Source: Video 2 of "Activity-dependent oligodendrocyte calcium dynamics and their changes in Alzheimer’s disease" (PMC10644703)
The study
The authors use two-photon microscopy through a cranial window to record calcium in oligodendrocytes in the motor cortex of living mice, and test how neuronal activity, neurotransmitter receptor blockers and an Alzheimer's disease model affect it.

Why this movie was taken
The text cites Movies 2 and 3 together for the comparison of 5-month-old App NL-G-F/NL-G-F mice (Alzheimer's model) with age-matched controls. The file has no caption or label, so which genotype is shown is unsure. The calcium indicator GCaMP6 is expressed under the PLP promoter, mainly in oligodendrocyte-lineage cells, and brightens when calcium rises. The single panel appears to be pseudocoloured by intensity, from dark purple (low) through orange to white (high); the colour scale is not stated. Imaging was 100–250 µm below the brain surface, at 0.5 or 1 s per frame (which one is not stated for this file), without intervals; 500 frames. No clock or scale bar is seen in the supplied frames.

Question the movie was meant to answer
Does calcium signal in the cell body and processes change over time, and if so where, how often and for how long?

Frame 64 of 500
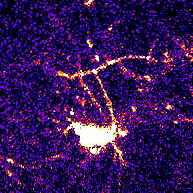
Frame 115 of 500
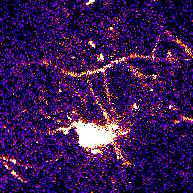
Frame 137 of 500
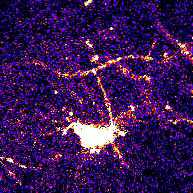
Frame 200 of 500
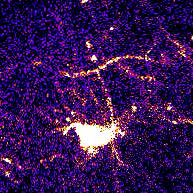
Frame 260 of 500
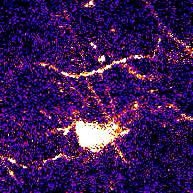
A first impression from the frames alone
One apparent sheath signals at its two ends at different times, and one end signals twice. Seen: GCaMP6 rises in the far stretch near frames 20 and 465 and at the opposite end near frame 438, while the stretch at the junction changes much less each time. Inference: the sheath may hold separate calcium domains in its cytoplasmic channels, with the far stretch a recurrent site. Neighbouring bright spots do not grow with the frame 20 event, which argues against simple refocusing there. Tilt can favour one end of the sheath, so confidence is moderate.

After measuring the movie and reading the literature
Fibre ends flash with calcium, sometimes together
In one fibre of one oligodendrocyte-lineage cell, two of three strong calcium flashes lit one end alone and one lit both ends within a frame of each other, so the flashes are local but the ends do not always act at different times.

The claim that this fibre's ends signal at different times is only partly right: it holds for 2 of 3 strong bursts, in 1 fibre of 1 cell. Two tests it needs, an inert second colour and volume imaging, cannot be run on this file.

A process from an oligodendrocyte-lineage cell meets a long thin fibre that looks like a myelin sheath. Straightened into a position-by-time map, the far stretch bursts at frames 20 and 465 and the opposite end at frames 19 and 438. After correction for image shift and 17 bright spots, these are the only events above z 4.5 at either end (6.2-21.3), and the middle stays at or below z 1.2. Focus excursions elsewhere look different.

The first reader missed that the frame-20 burst includes the opposite end. It coincided with sideways motion, although shift-matched frames reach only 71-73 units against 89-97 at frames 18-19. The coincidence gives p 0.056 before and 0.017 after correction, from a single joint burst, so I do not claim synchrony. The stretch beside the junction also joined that burst and fired alone at frames 82 and 93. A middle rise of 20-40 units could have been missed in the first two bursts.

What is seen is local, recurrent brightening. That it is local calcium is the best inference (about 80%). Separate domains inside one sheath remain untested: brightness steps near x 58 and x 122, and the frame-465 burst reaches beyond the side link, so adjoining segments fit as well. Only about 15% of GCaMP process area is MBP-positive in this paper.

In the other movies, one-ended bursts occurred on 2 of 3 lines tested, one in each movie. Both ends fired at different times on 1 of 3 (Video_3 arc). The third line, in Video_1, rose along its whole length. So end-separate firing is not a general rule here.

The source paper counts local spots and events and marks hot spots in Figure 1G; none of its five main figures, the supplement legends or the text read compares ends of one fibre. The nearest paper I opened, PMC10709653, reports independent and sometimes co-active process microdomains in cortical precursors. Only the end-versus-middle layout is left as new, and PMC6316190, on microdomains in internodes, could not be opened. This is a modest new case of a known kind.

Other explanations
1. Adjoining internodes, processes or another cell's fibre in line, about 35%. FOR: brightness steps at x 58 and 122; the frame-465 burst first appears near x 150-160. AGAINST: smooth continuous line in projections; the frame-20 burst crosses x 122 to about x 105.
2. One wider event with a hidden middle, about 15%, for the first burst mainly. FOR: near-simultaneous ends; weak sensitivity. AGAINST: middle residual z 0.7, few clipped pixels (0.8%); cannot explain frame 465, where the other end stays at z 1.7.
3. Focus, tilt or motion: about 5% for the three strong rises, about 10% for the opposite-end rise at frame 19. AGAINST: fiducial cross-validation; shift-matched frames reach 71-73 against 89-97 at frames 18-19. FOR: frames 17 and 20 (73 and 78) barely exceed matched frames; thin link rose 2.7.
4. Axon or other cell type, about 10%: NeuN 1.5%, S100b 8% of GCaMP cells; not testable here.
5. Noise: under 1%.

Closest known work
Nearest paper opened: PMC10709653 (keyword passages). In vivo two-photon imaging of mouse cortex: OPC calcium signals stay in process microdomains that act independently and occasionally together. Same: local, recurrent, sometimes co-active. Differs: precursors, not a sheath-like fibre; no end-versus-middle comparison. What is left as new is only the end-versus-middle layout on one fibre (2 solo bursts, 1 joint).
- PMC10644703 (source, opened): local process hot spots in this preparation; no end comparison.
- PMC7438061 (opened, keyword passages; abstract): spontaneous local transients in cultured oligodendrocytes.
- PMC10767123 (opened, one reference passage; abstract): cites local calcium signalling in nascent sheaths and tests its role in extension.
- PMC12148935 (opened, reference list only).
- Not opened because outside the open collection: PMC6316190 (Battefeld 2019, microdomain transients and waves in internodes; by title probably closer than any of the above), PMC5742537, PMC6478117. They may already contain this pattern.

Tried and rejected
Exact Fire-table inversion failed (large residuals), as did a first registration call; luma was used instead. Focus or motion as the cause of the strong bursts: rejected. Saturation hiding the middle: clipping is rare but sensitivity is limited. Reliable synchrony of the ends: not established (p 0.056 and 0.017, one event, overall correlation 0.13). Wave speed: half-rise times too noisy. General rule of end-separate bursts: not supported (1 of 3 lines in other movies, with one whole-line event).

